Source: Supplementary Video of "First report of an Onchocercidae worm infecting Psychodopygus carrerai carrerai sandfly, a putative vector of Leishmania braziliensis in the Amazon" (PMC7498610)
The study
The authors trapped wild sandflies with light-lit Shannon traps in primary forest at Xapuri, Acre, in the Brazilian Amazon. Females were immobilised with ethyl acetate and dissected on slides in a drop of sterile saline, under a coverslip, to look for natural infections and identify the species. Insects with unusual findings were filmed and photographed, then stored in ethanol for DNA sequencing.

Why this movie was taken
It documents, in the field laboratory, a fresh preparation of the head of a wild female Psychodopygus carrerai carrerai. Two insects were of interest; the paper does not clearly say which one is filmed. It is a single transmitted-light view, the bright round field on a black surround; no stain or fluorescent marker is described, so colours report no label. Guts and spermathecae were examined at 400x, but the movie's magnification is not stated. No clock or scale bar is visible in the frames supplied. Many frames are repeats (about 367 distinct of 2045).

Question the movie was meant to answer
Is anything other than the insect's own tissue present in this preparation, and if so where is it, what shape does it take, and does it move?

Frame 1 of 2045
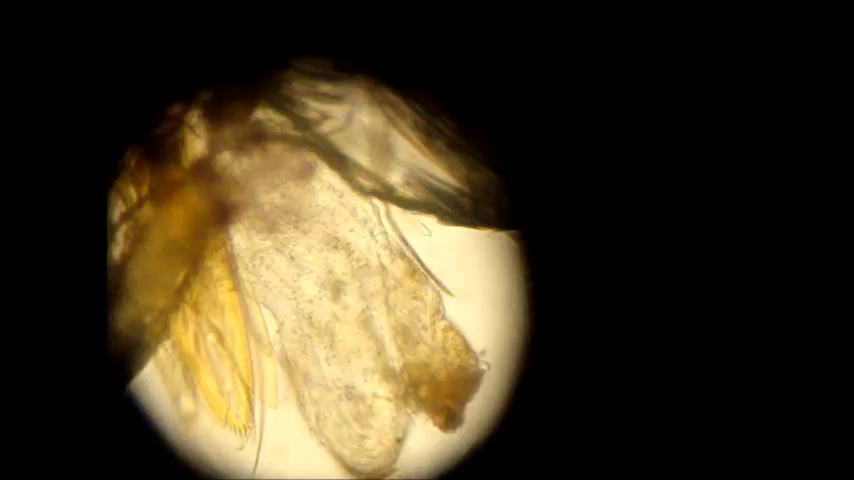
The preparation is the dissected head of a wild female sandfly, a blood feeder. In life, her short toothed mouthparts cut skin, so blood pools and is pumped through the food canal into the gut. Parasites can exploit that route: in infected sandflies, *Leishmania* promastigotes colonise the foregut, while in other blood-feeding flies filarial larvae mature in the body and move into the head and proboscis, leaving during a bite. Saline can keep such parasites alive and mobile, so the test is whether anything here has its own body outline and moves independently of the fly's tissue.

For now the head lies opened and flattened. Thick pigmented cuticle blocks light at its base, and amber blades ending in fine teeth are probably piercing mouthparts. Beside them, a broad, pale, granular lobe with a rounded end is probably soft insect tissue or a thin-walled appendage; it looks too wide relative to the blades to be a typical filarial larva. A denser brown clump lies alongside, perhaps damaged tissue. A slender tapered process projects beside the lobe, and tiny loops cling to the clump's edge. These could be setae, mouthpart stylets, tissue shreds or something foreign. One frame shows no motion, so no parasite can be identified yet.

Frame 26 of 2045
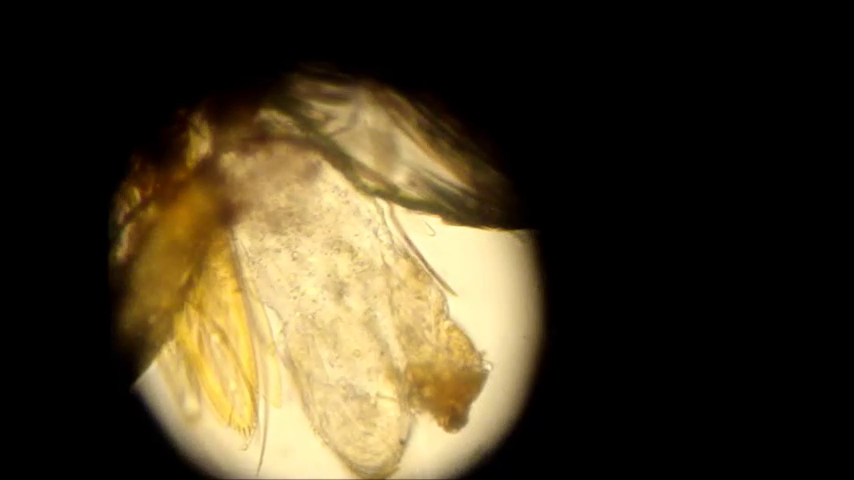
The fly's hard parts stay still, but the granules inside the pale lobe are beginning to rearrange, so something may already be acting on its contents. The toothed blades, slender process and brown clump keep their shapes and share only the small displacement of the view. Within the lobe a bright granule creeps toward the head, mostly late in the interval, and others in the upper lobe shift among themselves. A slight focus change could explain part of this, and pressure under the coverslip could move loose fluid, so it is not yet evidence of a parasite. The slender process stays smoothly curved, neither coiling nor thrashing, which favours a seta, stylet or other passive cuticle over an active worm.

The tiny loops on the clump's edge, and a small hook in the clear saline beside the process, also stay in place with no bending. They could be shreds or hairs, though such a brief look cannot rule out something alive and resting. Any parasite hidden inside the opaque clump or cuticle would also go unseen.

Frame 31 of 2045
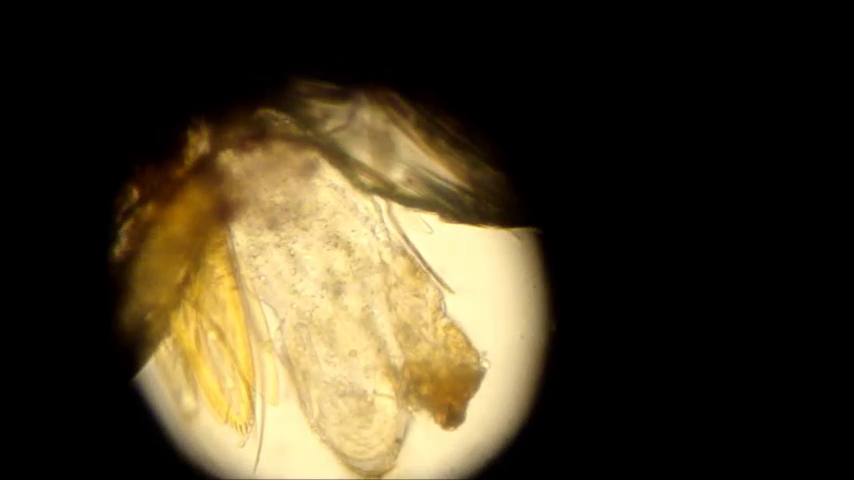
The contents of the pale lobe now shift independently of the fly's other tissue. A narrow, round-topped outline along the side nearest the blades creeps toward the head by about a quarter of its own width, while the blades, slender process, clump and lobe wall share only the small displacement of the view. In the rounded end, an oblique streak breaks up and nested curved lines take its place.

A small focus change may sharpen some of these curves and contribute to the shuffled granules in the upper lobe, but it would not by itself slide an outline past a still wall. Folds in a soft, thin-walled appendage pulled by surviving muscle, fluid squeezed under the coverslip, or a larva lying lengthwise or curled inside could all do this. The useful test is whether the inner curves keep moving while the wall stays fixed.

The loops on the clump's edge, the hook in the saline and the slender process keep their shape and place, which weakens the idea that any of them is an active worm.

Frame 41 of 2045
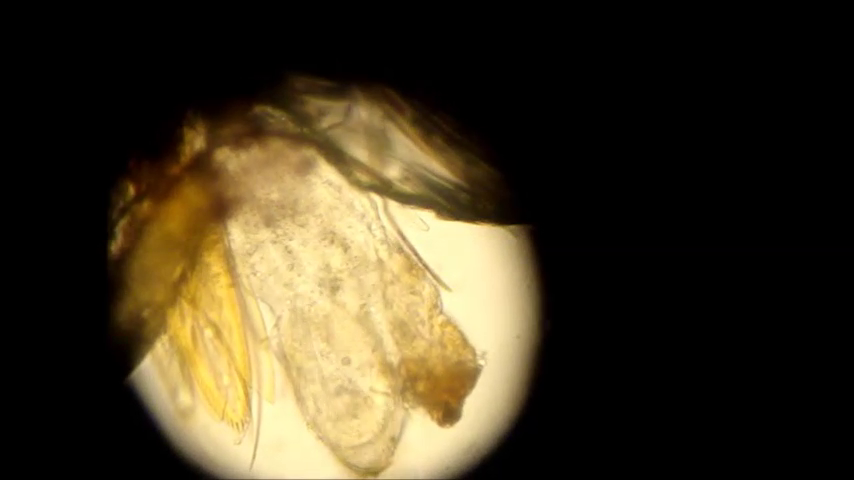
The contents of the pale lobe move strongly now, and in two directions at once. The narrow outline along the side nearest the blades climbs toward the head by roughly its own width, then loses its shape, and the nested curves at the lobe's end merge into a broad, smooth arc that begins to pull away from the tip. Meanwhile a small round body near the middle of the lobe travels the other way, toward the tip. The outer wall, blades and brown clump share only the slight drift of the view.

Focus could blur or sharpen these curves, but would not carry one granule steadily past a fixed wall. A worm-like larva folded inside the thin-walled lobe is probably the best explanation: as its body draws headward, it would push loose fluid and granules back toward the tip. A muscular nematode moves by bending its body against its surroundings. Fluid displaced under the coverslip or residual insect muscle contraction could also shift contents, and no complete worm outline with two ends is visible yet. The slender process, loops and hook remain passive.

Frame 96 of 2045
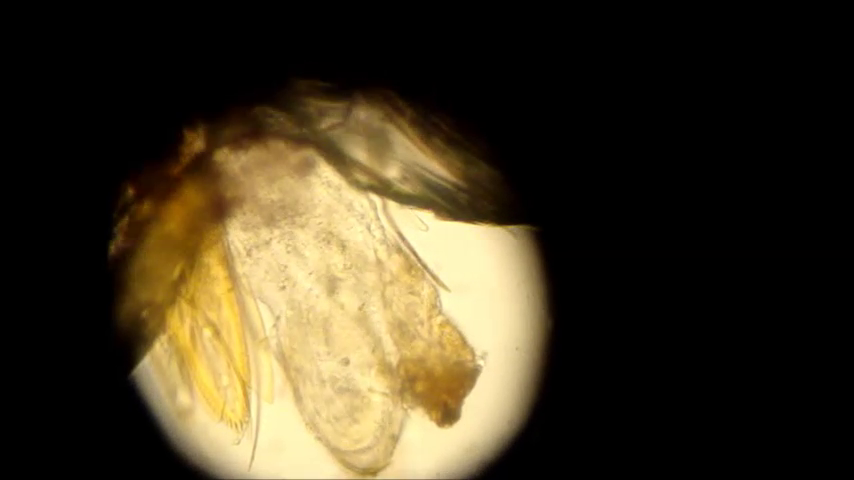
The contents of the pale lobe shift back and forth, so the advance in my last note was one phase of a reversible movement, not steady travel. The small round body moves slightly farther toward the lobe's rounded end, then returns almost to its starting place. The innermost curve meanwhile draws back from the tip, opening a wider clear crescent behind the wall, then fills that space again by the end. The outer wall, toothed blades and slender process do not share this motion.

A reversal like this weakens one-way drainage of fluid under the coverslip. It fits something muscular repeatedly pushing and relaxing: probably a folded larva turning within the lobe, since a nematode's muscles bend its body against internal fluid pressure. Rhythmic contraction of surviving insect tissue could also do it, and no head, tail or continuous body outline is visible yet. The brown clump and its edge loops stay passive.

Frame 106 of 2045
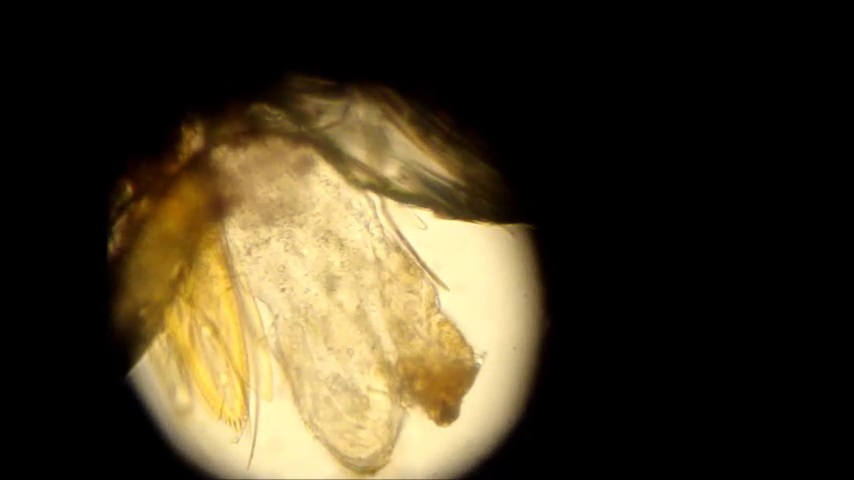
The contents of the pale lobe move through another phase of their back-and-forth cycle, now pressing toward the rounded end. The smooth inner arc breaks into several oblique, fold-like lines that crowd the tip and fill the clear crescent behind the wall. The small round body moves the opposite way, on toward the head, and turns from a dark spot into a paler ring. The narrow finger-like outline returns along the side nearest the blades, much as it looked before it was lost earlier. The toothed blades and slender process stay sharp and share only the drift of the view, so a focus change alone is an unlikely cause, though a change of depth could pale the round body.

The return of that outline suggests a lasting structure that rolls in and out of view, probably one stretch or end of a folded larva. A loose body that travels headward as the folds travel tipward fits fluid displaced inside a closed pocket. Pleats in the lobe's own lining, pulled by surviving muscle, remain possible because no continuous body can be traced. The brown clump and its edge loops remain passive.

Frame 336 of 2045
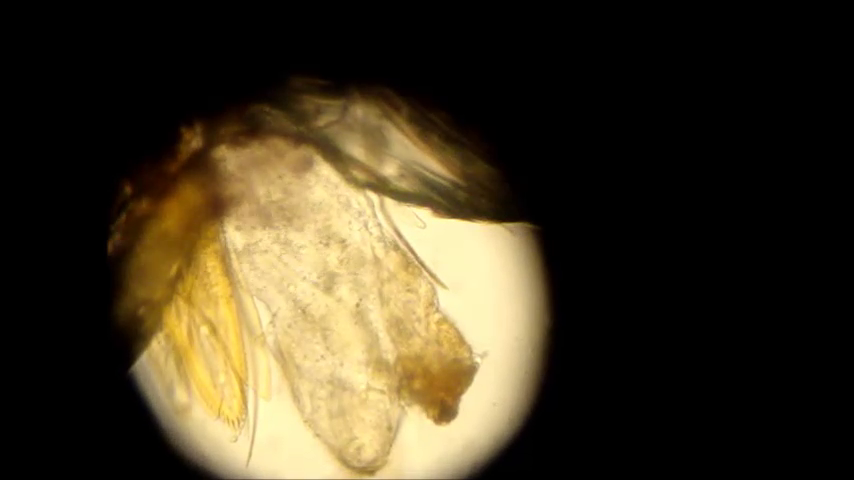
The moving structure in the pale lobe has changed from broad curves to a compact, rounded loop lodged at the tip. The nested arcs first tighten and shift within the rounded end, like a coil turning. They then break up, and a small loop appears at the extreme tip and stays there, while long, slightly oblique lines become more visible along the middle of the lobe. Probably a folded larva has slid lengthwise and pushed a bend or one end into the tip. In mosquitoes carrying filariae, infective larvae gather in the labium and leave through its tip during a bite, but no exit is seen here.

The end of the lobe also tapers, its side nearest the clump flattening as the coil loosens, so its wall is not as fixed as I described: it seems to yield to its contents. That favours a body pressing from inside, although contracting insect tissue remains possible until a head, tail or full outline shows. The clump, its loops and the slender process stay passive.

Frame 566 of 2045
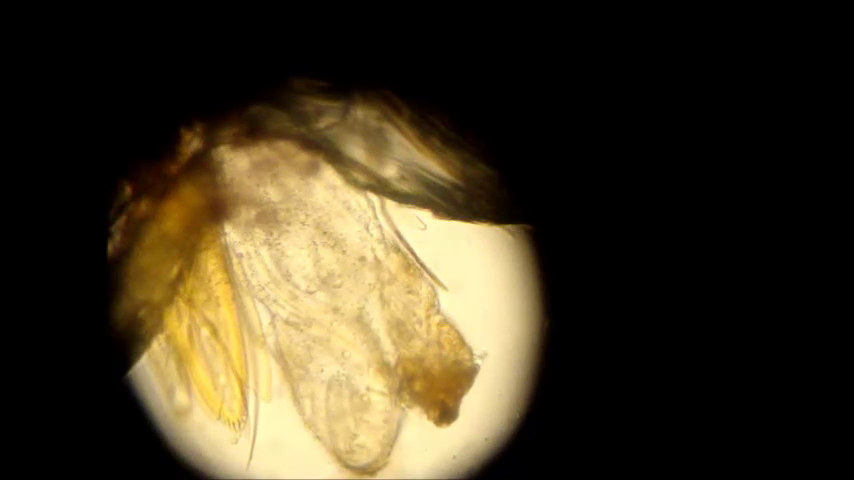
A long, slender, cylindrical body is now moving inside the pale lobe, almost certainly a live nematode larva. Smooth parallel lines first appear as a curved band near the lobe's base on the clump side, then sweep across and extend as one sinuous band from beside the dark cuticle down most of its length. The band next bows against the wall nearest the blades and crosses obliquely toward the clump. The wall bulges outward there, closing nearly half of the clear gap beside it, then relaxes as the bow eases. The band then breaks up from the base, leaving arcs along the blade side and elongated nested loops in the tip.

Pleats or contracting insect muscle would hardly form so long a smooth band that bends, sweeps past the granules and pushes the wall out, so I now consider those alternatives unlikely. A nematode bends by shortening longitudinal muscle on one side against its pressurised body, here levering against the lobe's wall. The several parallel lines could be one worm's body wall and gut, a folded worm, or two lying together. Neither end is visible, nothing has escaped into the saline, and the clump, loops, process and hook remain passive.

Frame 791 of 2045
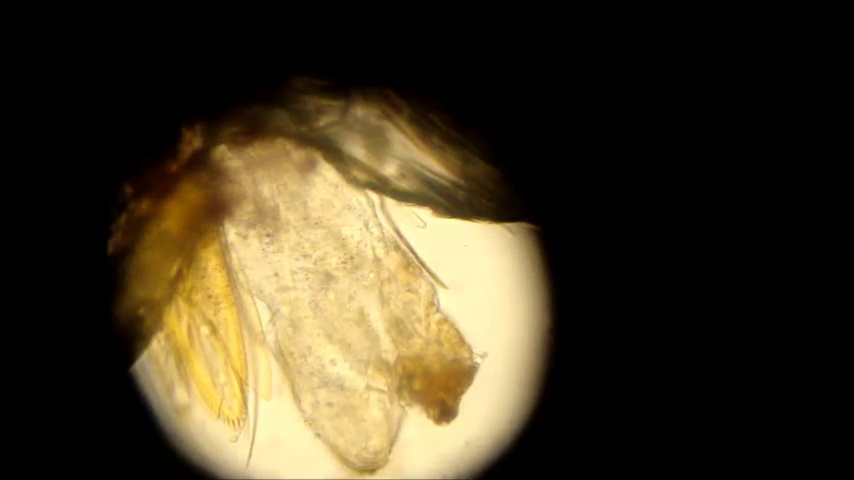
The larva is probably working a hairpin bend of its body up and down the pale lobe without getting out. A narrow, round-topped outline rises headward from the lower lobe and opens into long parallel lines, which join below in a smooth U just short of the tip. The U then withdraws by about a sixth of the lobe's length, leaving only granules in the tip, while its lines reach back toward the base on the clump side. It holds there, slides down again, refills the tip and tightens into small coils.

Two long limbs joined by a rounded bend favour folding over my earlier option of a single straight worm's wall and gut, though two worms together remain possible. The round top could be a second bend facing the head, or an end of the worm. The tip can empty and refill, so the larva is confined but not wedged there; it probably slides through loose fluid as its bends push on the wall.

By the end only a faint curl remains at the tip. The band has probably rolled out of focus, since the tip looks closed and no worm appears in the saline. The clump, loops, process and hook remain passive.

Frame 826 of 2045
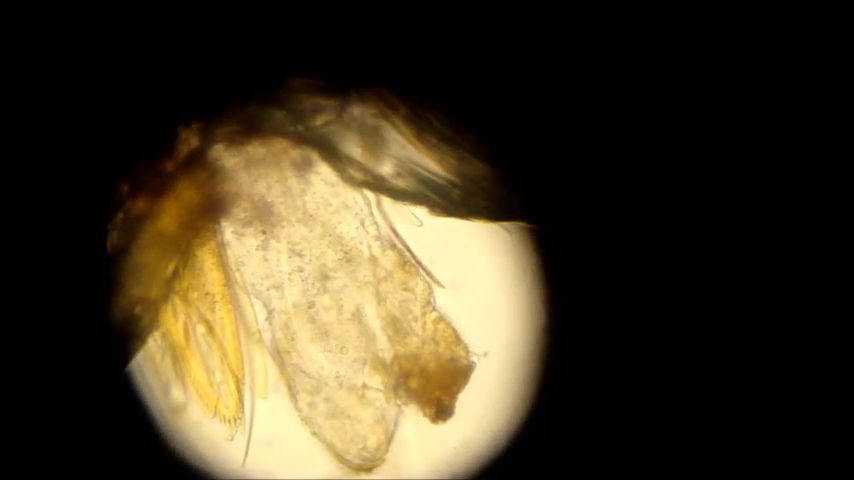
The larva is probably still moving slowly inside the pale lobe, with its long limbs returning to view rather than leaving. Early in this interval only short, mostly crosswise marks cross the middle of the lobe. Smooth lengthwise lines then appear along the side nearest the blades and persist, running down from the upper lobe and curving toward the clump above the tip. The small curl stays at the tip, which remains closed.

This supports my earlier guess that the body had rolled out of focus. A slight focus change may add to the effect, because some small round bodies in the lobe also become crisper, so I would not measure any distance travelled from this. The lines are too faint to trace to a head or tail, or to decide between one folded worm and two.

The clump, its edge loops, the slender process and the hook share only the drift of the view, and no worm appears in the saline.

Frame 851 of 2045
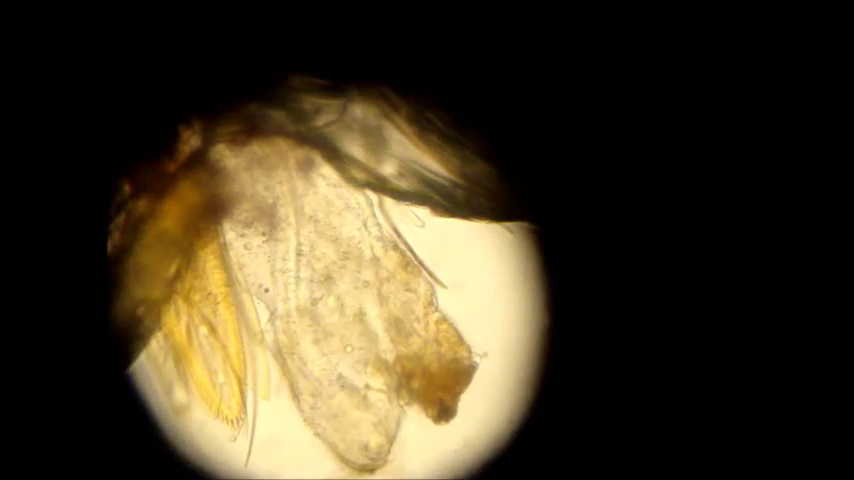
The larva's body now shows as a long, nearly straight, smooth-sided band running from beside the dark cuticle at the lobe's base to about mid-length, so at least one limb lies lengthwise in the upper lobe. Its parallel edges emerge gradually and then persist. Partway through, the band glides toward the clump by about a quarter of the spacing between its parallel edges, while the lobe's wall stays put; it then pauses. That is a small but real sideways movement, probably a shallow bend or roll.

Part of the sharpening may still be depth, because round bodies elsewhere in the lobe sharpen at the same time as other granules soften. Fine, closely spaced crosswise marks overlie the lower part of the band, but similar marks cross the granular tissue beside it, so they are probably granules and not rings of a nematode cuticle. The curl remains in the closed tip, but its connection to this band cannot be traced. No end shows, and the saline stays free of worms.

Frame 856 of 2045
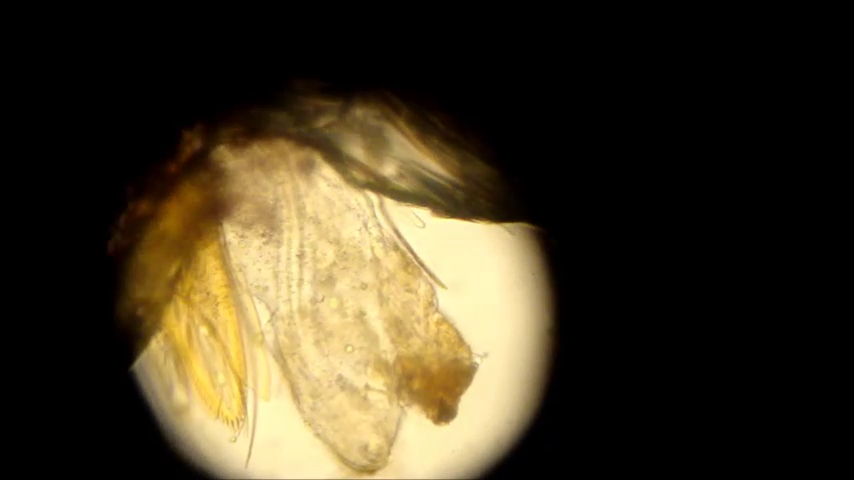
The larva probably has two stretches of its body lying side by side in the upper lobe, as a hairpin fold would place them. The single band has become three or four nearly parallel lines running from near the dark cuticle to mid-length, all bending gently together. One worm's two walls and gut, or two worms, could give the same lines.

The lines also step toward the clump by about a fifth of their spacing, by a similar amount along their length, while the lobe's wall and the blades stay still. So the body is probably moving again. The sudden clarity is not all movement: round bodies on the blade side vanish and the hairs on the dark cuticle change sharpness, so the focus has shifted a little as well. A still, ringed insect trachea might look like this in one view, but it would not step sideways or fold as seen earlier. The curl stays in the closed tip, and no end or escaping worm is visible.

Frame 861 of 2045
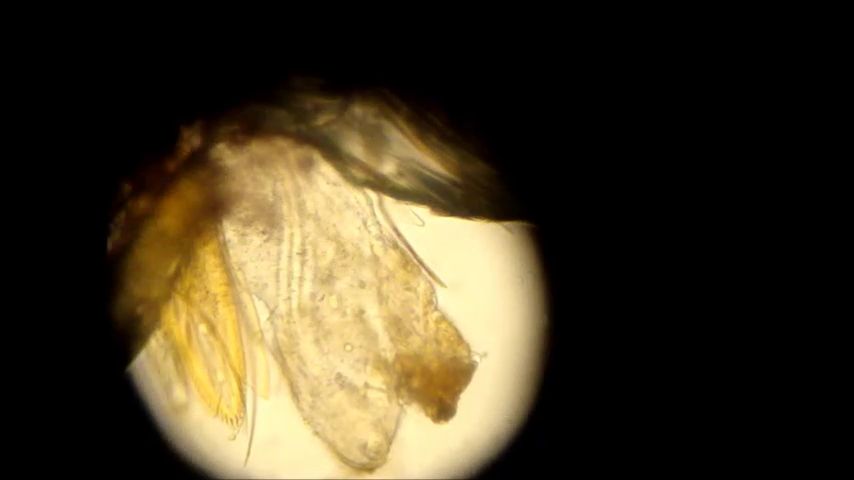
The larva keeps edging sideways toward the clump over these few frames, and two stretches of its body now probably show more clearly, lying side by side in the upper lobe. The faint parallel lines have become two pale, smooth-edged bands that start near the dark cuticle, curve gently together and fade around mid-length. They move together by up to a fifth of their spacing, while the lobe's wall does not. The matching curve fits the two limbs of a hairpin, although no bend joining them is in view, so two worms remain possible. Separate pale bands fit less well with one worm's walls and gut, but do not exclude it.

Small granules nearby and the hairs on the cuticle change sharpness too, so a further small change of focus probably sharpens the bands. The step is in the same direction as the last one, which fits a slow, continuing bend better than a resting worm. The curl stays in the closed tip, still not traceable to either band. The clump, its loops and the slender process share only the view's drift, and no worm is free in the saline.

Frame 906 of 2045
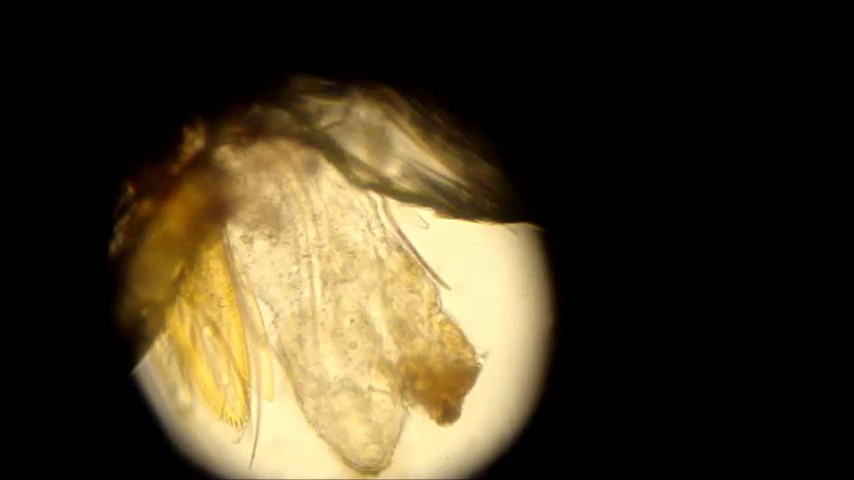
The larva continues its sideways sweep: the two pale bands in the upper lobe glide together, away from the blades and toward the clump. They advance in small steps, in all by more than the spacing between their parallel edges, and farther at mid-lobe than near the head. The lobe's wall and the hook do not follow, so drift of the view cannot account for it, and an anchored, ringed trachea is now a poor explanation for these bands.

Moving as a pair fits two limbs of one folded worm, although two worms lying together could do the same. A slow sweep that grows with distance from the head, without obvious lengthwise travel, is probably a shallow bend or a swing about a held upper stretch, with muscle on one side shortening while the lobe's wall restrains the body.

Late on, the bands seem to narrow into one brighter strip reaching slightly lower, but the round body turns from bright to dark then, so changing focus may contribute. The curl stays in the closed tip, with no end or escape visible.

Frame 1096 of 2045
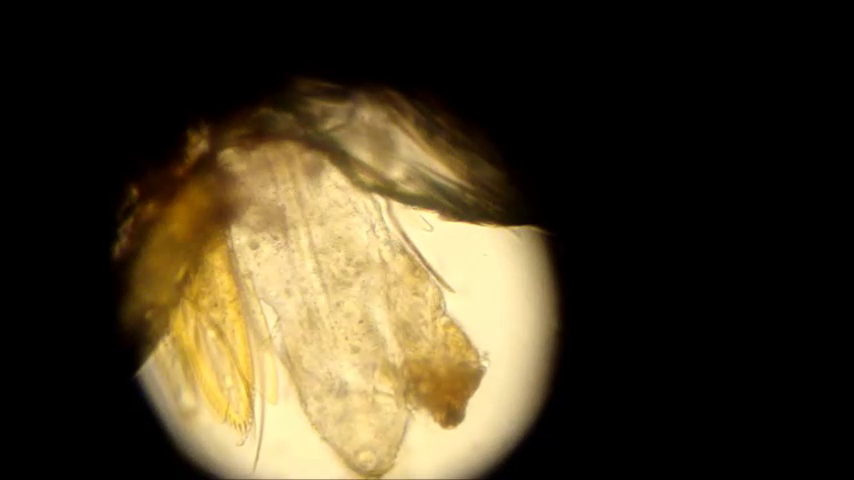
The larva keeps bending inside the pale lobe without leaving it. Its paired bands first carry on toward the clump, then settle in the middle of the lobe, at times showing as long, nearly parallel lines reaching below mid-length. While they lie there, they make small, quick side-to-side shifts that the lobe's wall does not share. At the very end they swing rapidly back toward the blades, crossing two or three times the spacing of their edges near the head, so their upper part lies closer to the blades and runs straighter, slanting toward the clump lower down. The wall, blades and slender process do not share that change, so drift of the view cannot explain it, though granules sharpening and fading show that depth or focus also varies.

A bend that forms slowly, is held, and then reverses fast fits alternating contraction of muscle on opposite sides of a pressurised nematode body. The small shifts are probably twitches of the held body, and the fast swing argues against a failing worm.

The curl in the tip now looks like a small closed ring, perhaps a tight bend or simply a droplet, so it may not belong to the worm. No end or escape is visible.

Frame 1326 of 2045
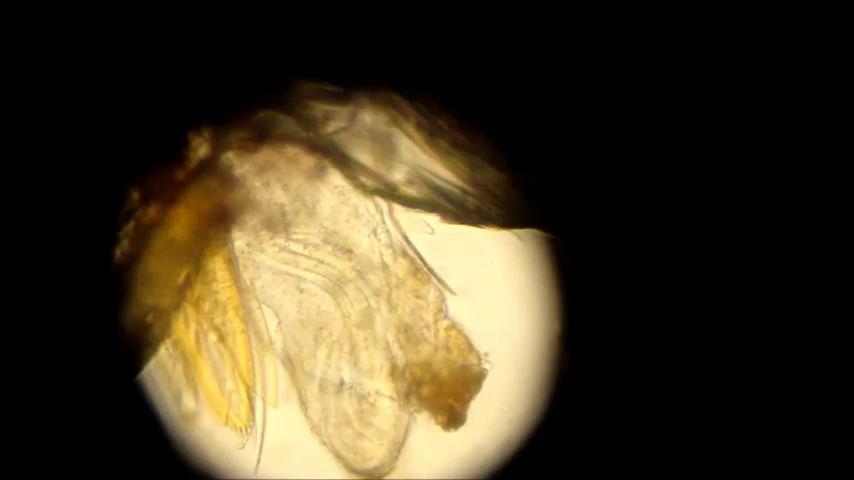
The larva is still bending vigorously inside the lobe. Its straight bands swing on toward the blades and fade from view, then reappear suddenly as a smooth bow pressed against the wall nearest the blades, probably as the body rolls back into focus. The bow holds for a while, then swings away from the wall into an oblique crossing. By the end it arches the opposite way, running over toward the clump and turning down into the tip. A reversal of curvature like this is what alternating contraction of muscle along opposite sides of a nematode's body would produce, with the wall probably giving it something to push on.

The tip refills too: the small ring gives way to an elongated loop, then to nested curves that round out the tapered wall. That favours a bend of the worm over a droplet. Several limbs lie together, but one folded worm or two remains undecided. No end appears, the tip stays closed, and the slender process and hook remain passive.

